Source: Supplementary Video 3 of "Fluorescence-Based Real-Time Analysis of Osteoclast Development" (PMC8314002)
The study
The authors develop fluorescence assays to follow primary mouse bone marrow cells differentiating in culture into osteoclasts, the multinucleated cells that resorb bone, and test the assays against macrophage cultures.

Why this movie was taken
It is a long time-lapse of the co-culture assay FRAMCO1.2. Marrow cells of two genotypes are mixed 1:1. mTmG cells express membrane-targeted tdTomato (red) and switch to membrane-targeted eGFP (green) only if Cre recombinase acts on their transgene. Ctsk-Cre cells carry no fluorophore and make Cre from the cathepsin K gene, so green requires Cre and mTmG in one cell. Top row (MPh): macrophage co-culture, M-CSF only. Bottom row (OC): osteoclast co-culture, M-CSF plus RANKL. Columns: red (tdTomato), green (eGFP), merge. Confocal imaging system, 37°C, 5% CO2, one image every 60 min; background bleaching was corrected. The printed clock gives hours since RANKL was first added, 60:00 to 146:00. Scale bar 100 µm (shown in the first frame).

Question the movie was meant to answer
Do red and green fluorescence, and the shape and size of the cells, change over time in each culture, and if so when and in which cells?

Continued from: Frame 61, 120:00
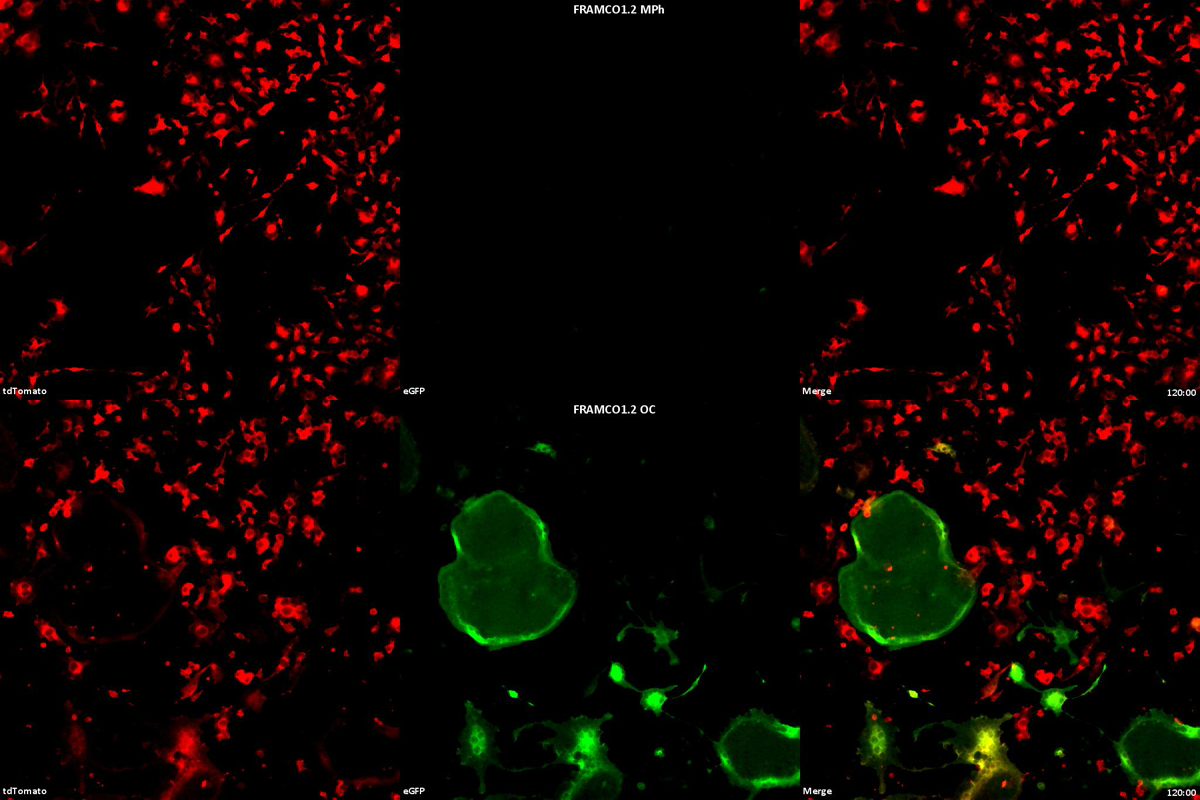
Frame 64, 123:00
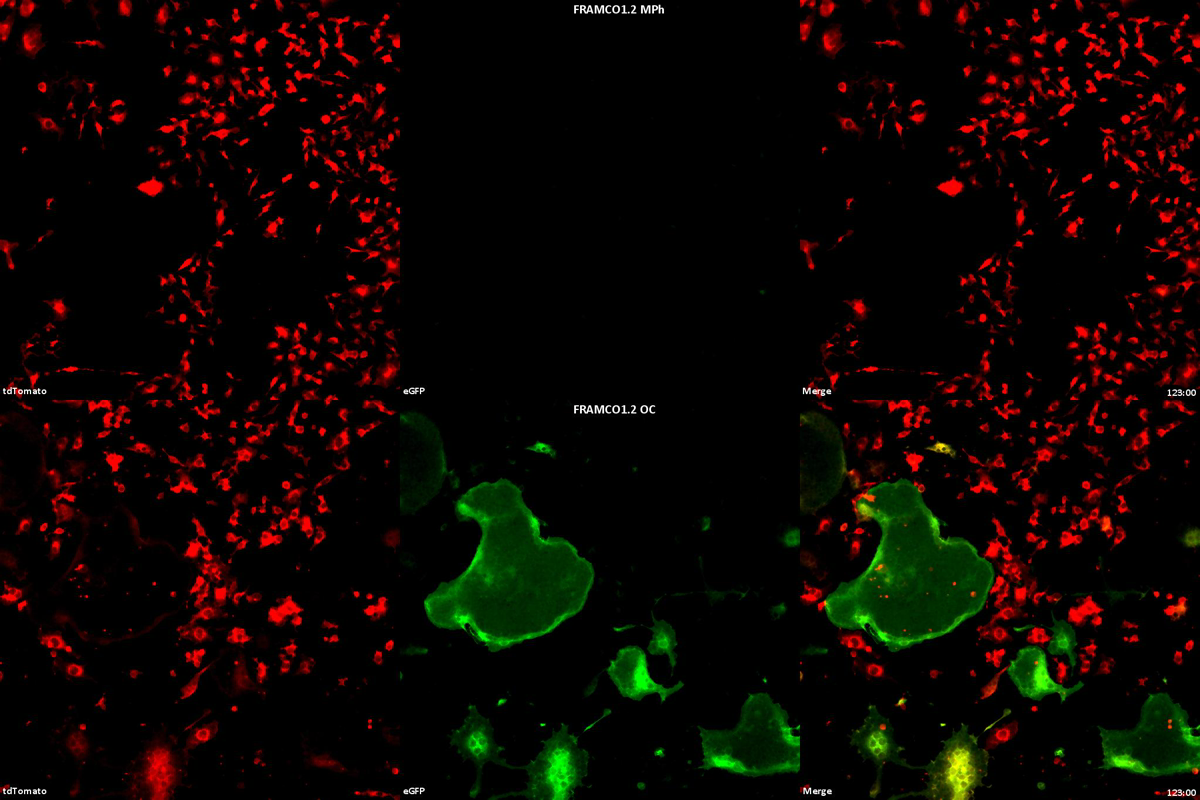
The osteoclasts are switching from retraction to spreading, and a shed arm has gained a new partner. The compact arm fragment of the giant near the lower edge and the small eGFP-positive neighbour draw together by 121 h and form one spread cell by 122 h, which becomes more compact at 123 h. They have probably fused along the strand between them, though close overlap is possible. Separation followed by fusion with another cell is known from osteoclasts in culture [PMC3349023] and in living mice [PMC7938889]; here it would pass membrane, and perhaps nuclei, from the giant to a neighbour.

The central osteoclast does not divide at its waist. One flank stays deeply concave while lobes advance above and below it, the lower reaching a tdTomato-positive cell by 123 h. Anchored corners with tension between them would explain this shape. tdTomato puncta scattered over the eGFP sheet may be old reporter in endolysosomes or engulfed debris.

The parent giant spreads again, the two dual-reporter bodies stay tethered, and a faint dual-reporter giant advances into the field beside the central one. The M-CSF macrophages remain small and eGFP-negative.

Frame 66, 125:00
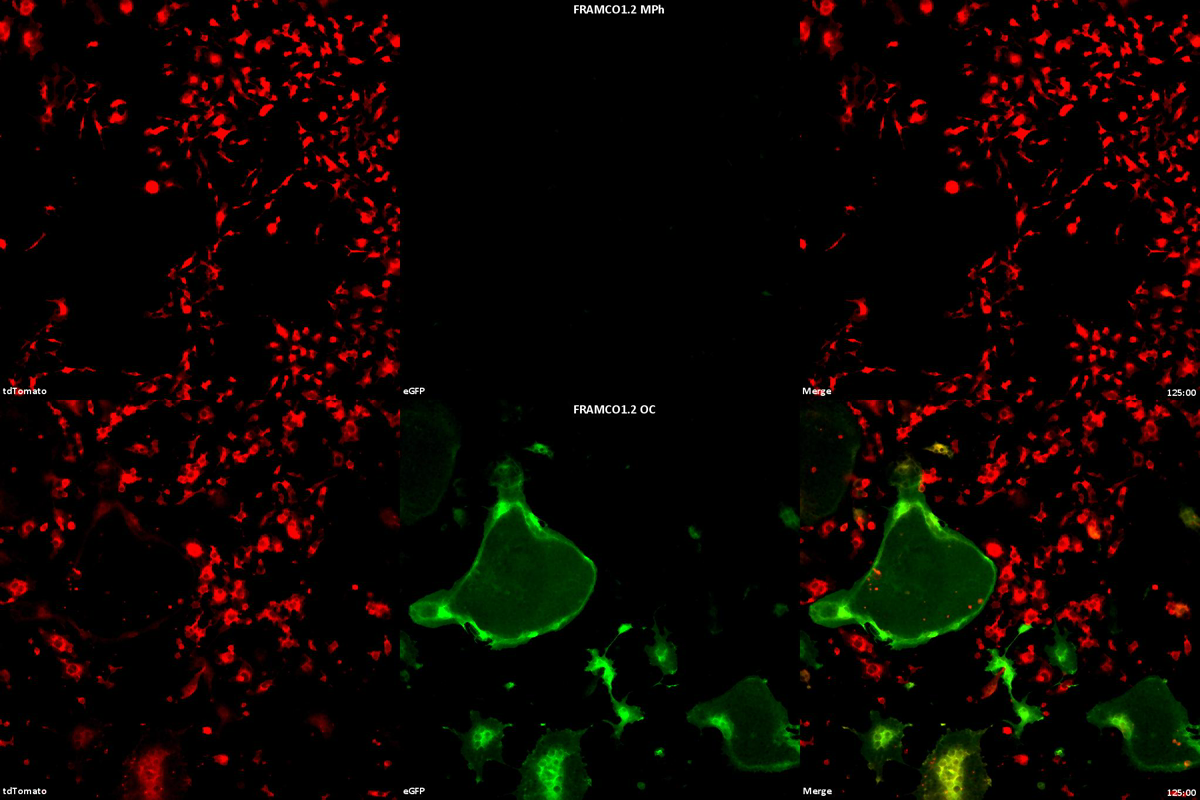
The osteoclasts are pulling their lobes into narrow necks, so tension is again beating spreading. The central sheet's two lobes, still broad at 123 h, taper by 124 h; by 125 h the upper one is a small knob on a thin stalk, and the lower one is also pinched. eGFP-rich membrane gathers at both necks while the main body keeps a smooth, taut margin, probably as actomyosin tension draws the edge between firm adhesions. The upper knob is dimmer and holds more tdTomato, perhaps old reporter or a small cell attached or fused there. It may be shed, but is still connected.

The newly merged cell below does not stay whole: it stretches into a dumbbell at 124 h and is two spiky bodies on a strand at 125 h. Either its merger was incomplete or the joined cell is already dividing again.

The tdTomato-rich giant, still linked by a thread to its smaller partner, spreads and shows its ring profiles. The M-CSF macrophages stay small and eGFP-negative; one bright, larger cell has rounded up, perhaps dividing or detaching.

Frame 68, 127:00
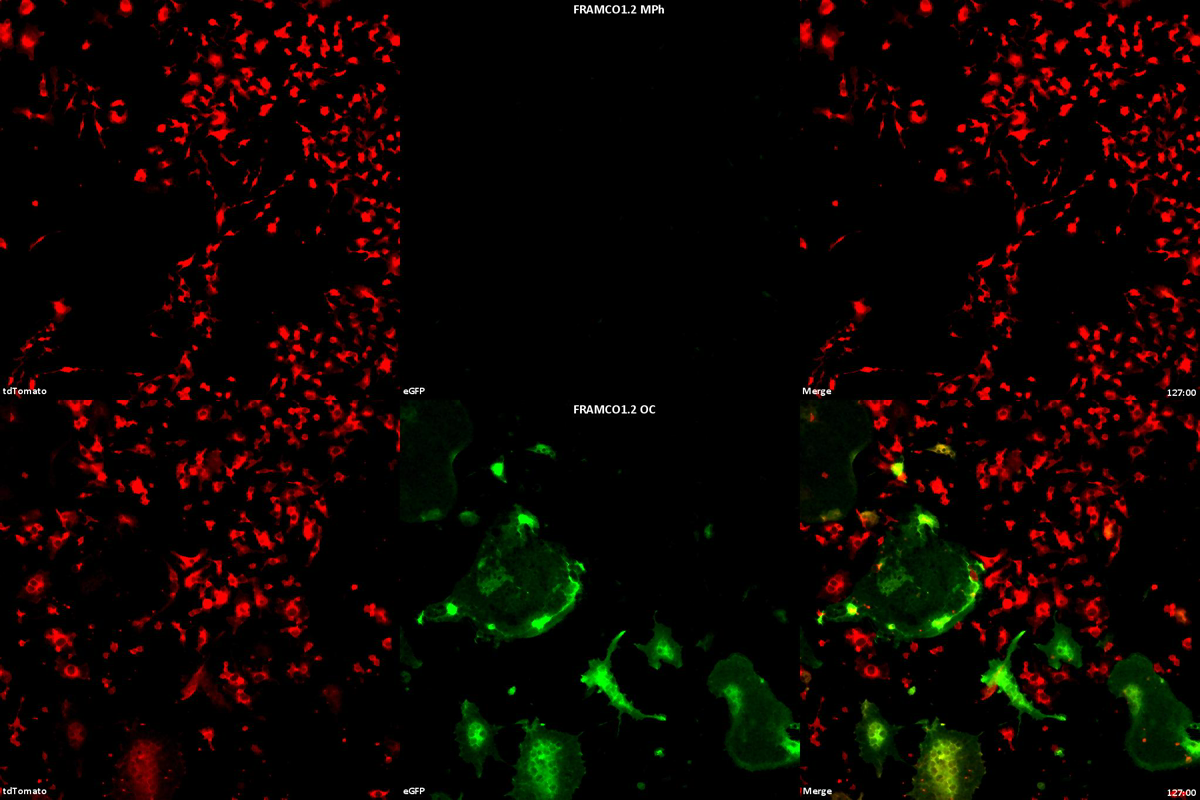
The central osteoclast has probably died, its long stretch ending in membrane failure. Between 125 and 126 h its smooth, taut rim breaks into ragged eGFP-rich clumps, the sheet dims and a mottled patch appears inside. From 126 to 127 h this footprint hardly changes, unlike the restless living giants. Rupture that leaves adherent membrane behind would explain this better than the compact collapse of earlier giants. The dimming could reflect lost or detached membrane; it need not mean the reporter was switched off.

The upper knob has separated as a compact body with both reporters, so it was shed, though probably by the parent's collapse rather than orderly fission; its own survival is uncertain.

The dumbbell cell thickens its strand by 126 h and becomes one body with two long arms by 127 h, again favouring a persistent cytoplasmic bridge. The faint giant at the border spreads further. The M-CSF macrophages stay small and eGFP-negative, and the rounded one has not visibly divided.

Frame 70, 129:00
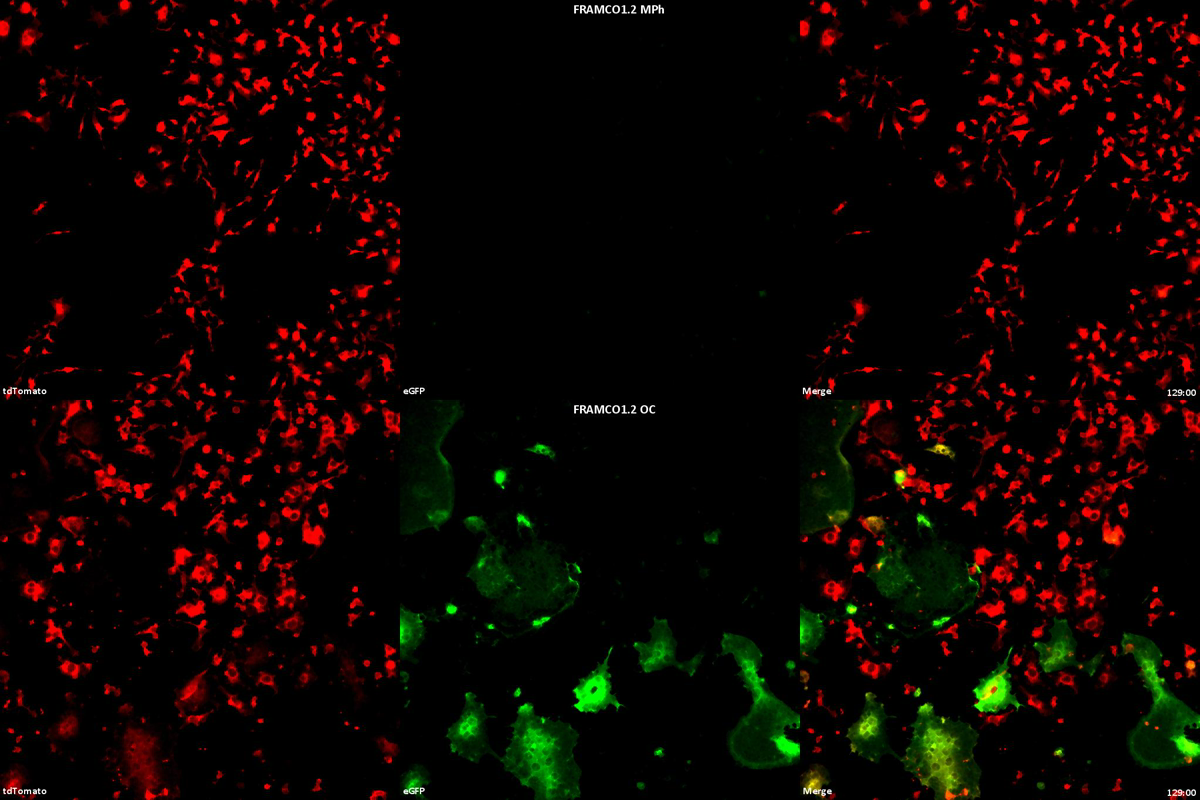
The dead central osteoclast is now losing material rather than reshaping: its eGFP-rich rim breaks into isolated remnants by 128 h and the sheet fades further by 129 h, yet its footprint stays in place. This supports rupture with membrane left on the substrate. Neighbouring macrophages could be clearing it, but uptake is not visible.

The former dumbbell cell withdraws both arms in two hours and becomes one compact eGFP-bright body, so its parts have finally consolidated. A small tdTomato-positive cell, at its edge at 128 h, lies within its outline at 129 h, in a gap in the eGFP signal. The membranes have therefore not visibly mixed: enclosure or engulfment, or a stage before fusion, would fit better than completed fusion.

The eGFP-positive osteoclast at the far border pinches into a narrow neck above a rounded sheet, while the giant at the opposite border advances behind a taut, concave edge. The M-CSF macrophages remain small and essentially eGFP-negative.

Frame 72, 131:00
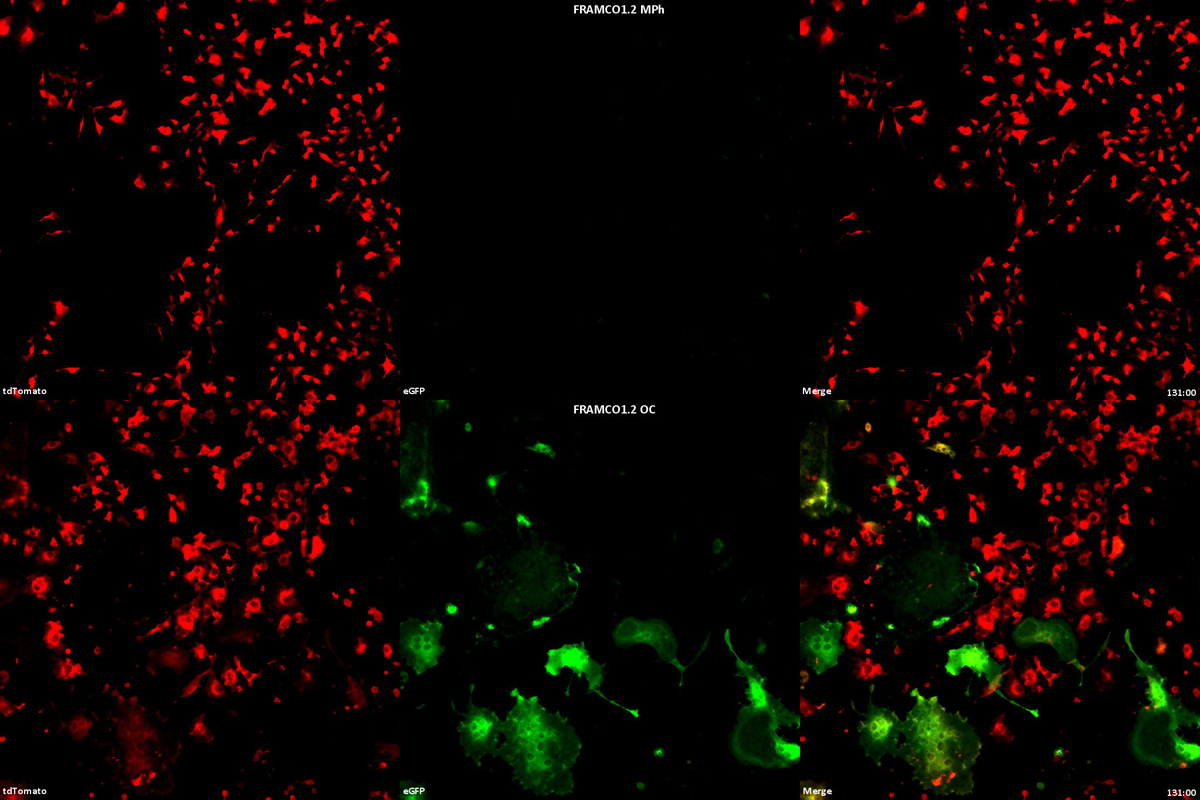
The faint giant at the upper border has stopped advancing and is probably collapsing. Its taut edge draws back by 130 h; by 131 h the sheet is narrower, dimmer and ragged, with membrane carrying both reporters clumped at its lower corner. This resembles the central osteoclast's failure, but with more retraction. The central remnant also loses its left lobe by 131 h, through detachment or clearance.

The compact eGFP-bright osteoclast closes its gap by 130 h, then becomes a crescent with a long, bulb-tipped arm. tdTomato signal lies at its edge rather than spreading through it, so the enclosed cell probably slipped out and was neither engulfed nor fused.

Its neighbour adopts a broad, smooth front and thin tail, as in polarised migration, while the far-border osteoclast withdraws its upper lobe into a stalk, gathering eGFP-rich membrane near its base. Near the lower edge, the ring-filled giant and the smaller body that split from it at about 118 h, tethered since then, come into broader contact without demonstrable fusion. Small tdTomato-positive cells now cover about twice the area they did at 114 h, so precursors are still accumulating around the giants. The M-CSF macrophages remain small and essentially eGFP-negative.

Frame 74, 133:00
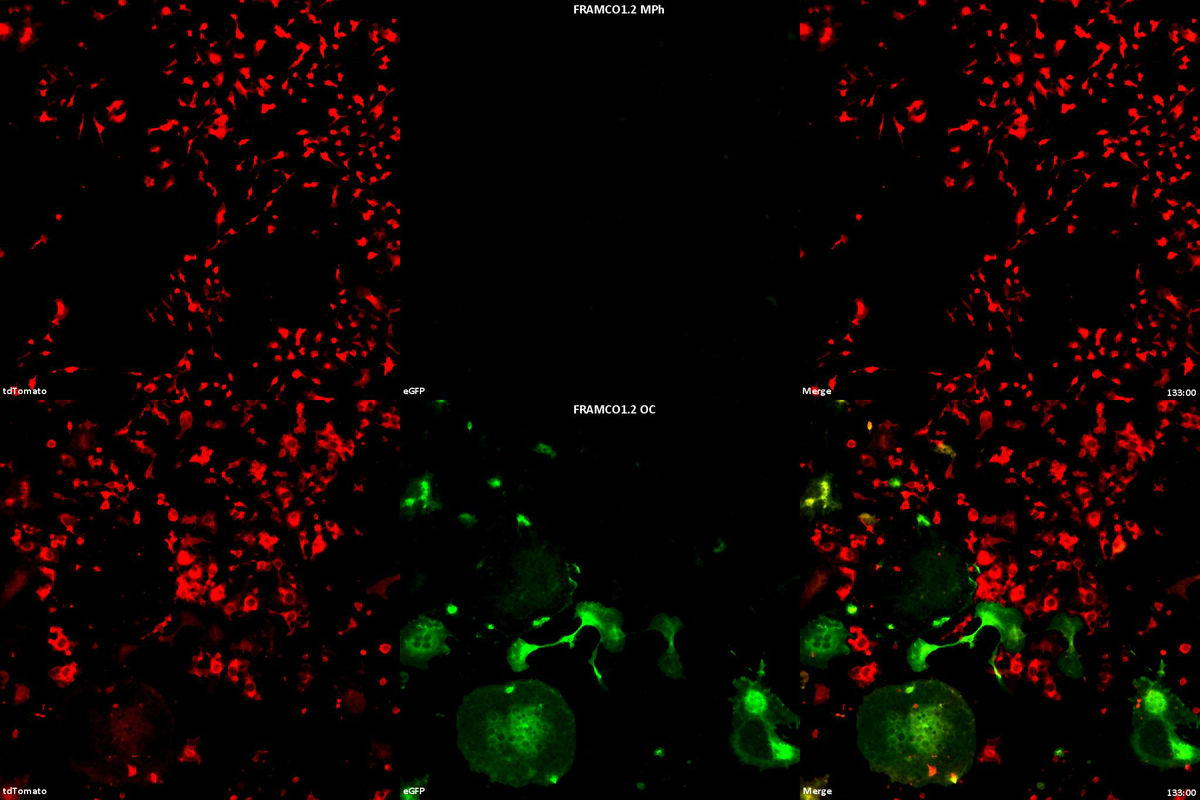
Two osteoclast bodies have very probably fused, and this is a reunion: the smaller eGFP-positive body and the ring-filled giant near the lower edge drew apart from one cell at 117 to 118 h and stayed tied by a thin strand. Their boundary is gone by 132 h, when nucleus-like rings fill one continuous sheet. They may never have fully divided, so a reopened bridge explains the merger as well as new fusion does; osteoclast parts that return and fuse again are known in culture [PMC3349023]. By 133 h the sheet has spread into a smooth, nearly circular disc about 200 µm across, with the rings gathered centrally and a broad, thin margin around them. Such a shape would suit a cell rebuilding a peripheral adhesion belt, with its nuclei drawn inward by the cytoskeleton. Because both partners already made eGFP, their reporter need not have come from new recombination.

The compact eGFP-bright osteoclast spreads at 132 h, then stretches into two lobes on a thin bridge, so its consolidation was temporary. Its migrating neighbour also becomes an hourglass. The far-border cell pulls its stalk into a compact body, leaving fragments behind. At the upper border the faint sheet disappears, supporting collapse. The M-CSF macrophages remain small and essentially eGFP-negative.

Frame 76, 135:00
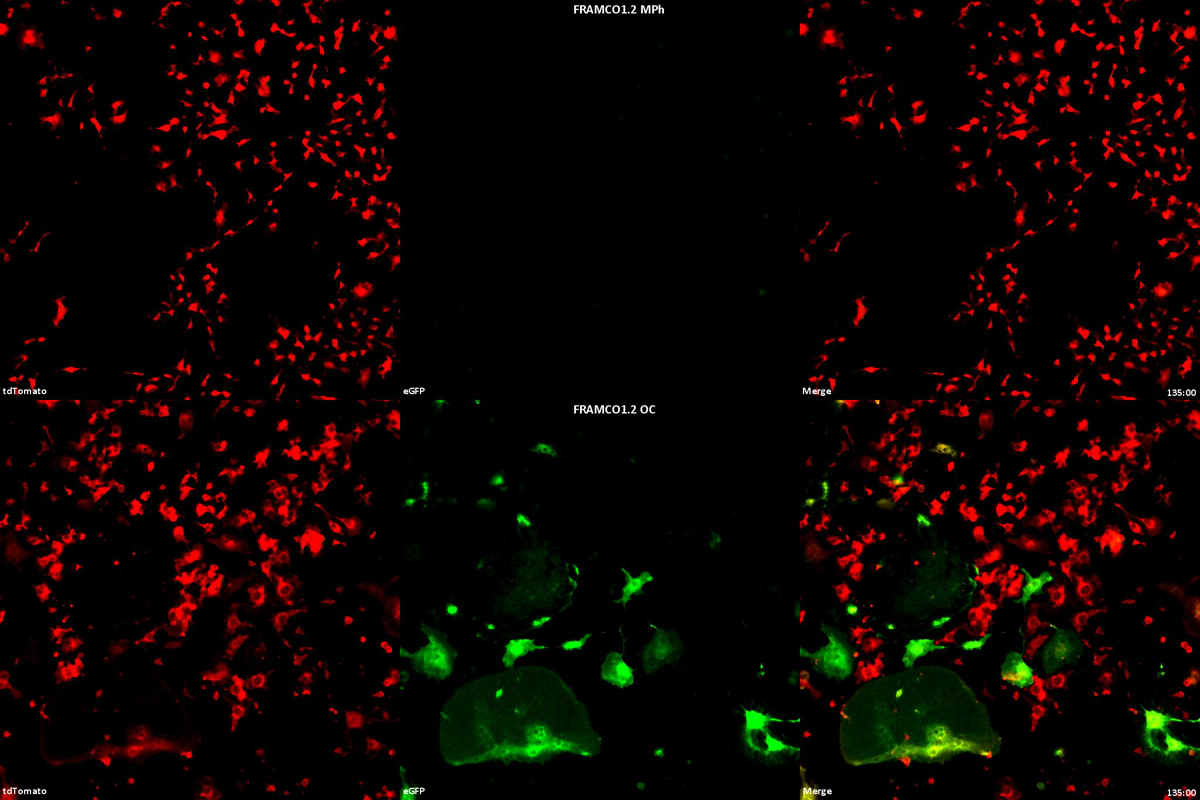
The newly merged giant near the lower edge is polarising, while the neighbouring osteoclast is breaking up. The giant's disc flattens along one side by 134 h, and by 135 h it is a broad dome with a thin, smooth leading sheet and a straight rear edge. Its nucleus-like rings and membrane carrying both reporters gather at that rear. The cell probably protrudes on one side while actomyosin tension pulls the other taut. It remains one sheet, which supports fusion.

The two-lobed osteoclast is being pulled toward four eGFP-positive pieces. At 134 h a compact body and a small fragment are joined by a fine strand beside a separate-looking dumbbell. By 135 h that strand has a gap and the dumbbell has become two bodies with only a faint, beaded thread between them. This fits fission in progress, but the threads mean that separation cannot be called complete, and the pieces' viability is unknown. One piece overlaps tdTomato signal, with no proof of fusion.

The far-border osteoclast contracts into a bright body with thin arms, perhaps an early collapse. The M-CSF macrophages remain small and essentially eGFP-negative.

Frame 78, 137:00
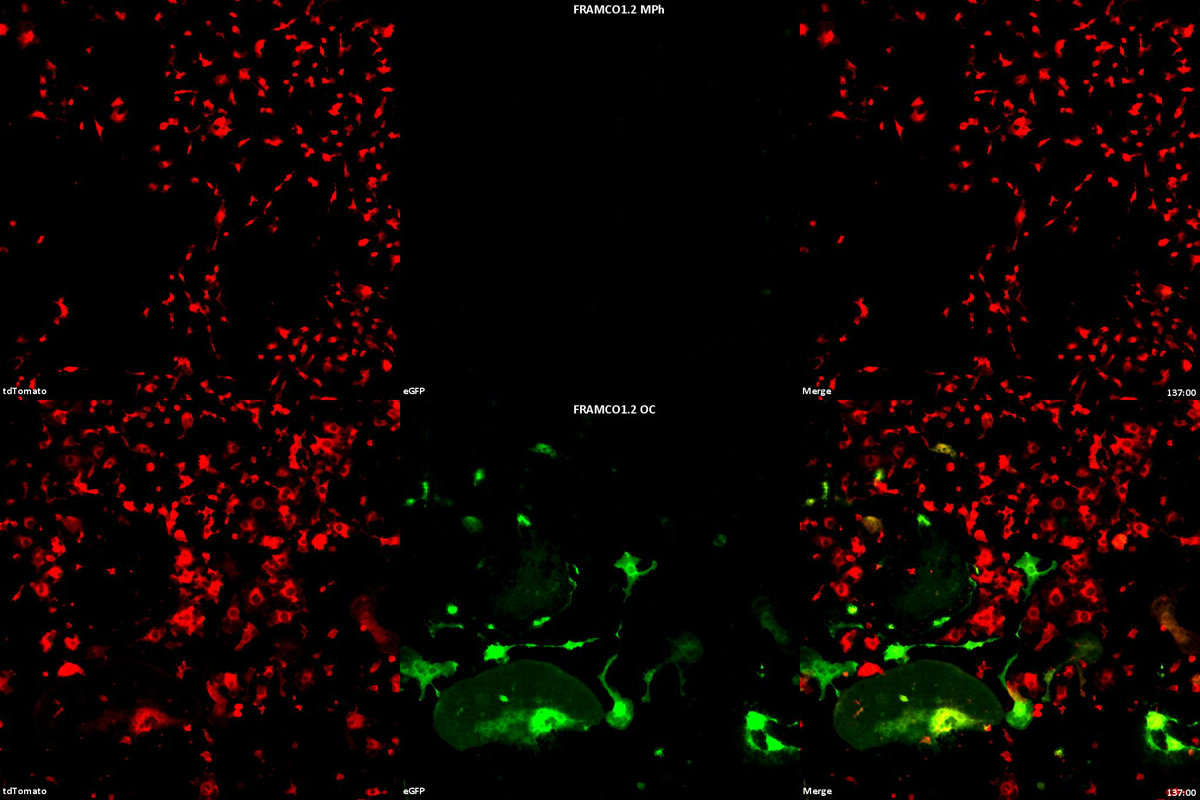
The osteoclast fragments are still partly joined, so their separation is drawn out over hours. By 136 h a long, thin, continuous eGFP-positive strand links the star-shaped piece to the one overlapping tdTomato signal, where only a beaded thread was visible before. By 137 h it is broken, leaving an arm on the lower body and scraps between them. The other two pieces, nearly touching at 136 h, draw apart on a thin strand. Such tethers are probably surviving cytoplasmic bridges, though new contacts stretched as the cells move are possible; parting may require their rupture. Bridges of this kind precede osteoclast fission in other cultures [PMC3349023].

The giant near the lower edge loses its straight rear: its margin bows outward by 136 h and becomes a smooth oval by 137 h. Membrane carrying both reporters condenses from a broad band into one compact zone around a dark centre, perhaps the nuclear cluster or a vacuole. Its polarity was therefore transient.

Its dim neighbour thins into branching arms, probably retracting, and a dual-reporter cell enters at the far border. The M-CSF macrophages stay small and essentially eGFP-negative.

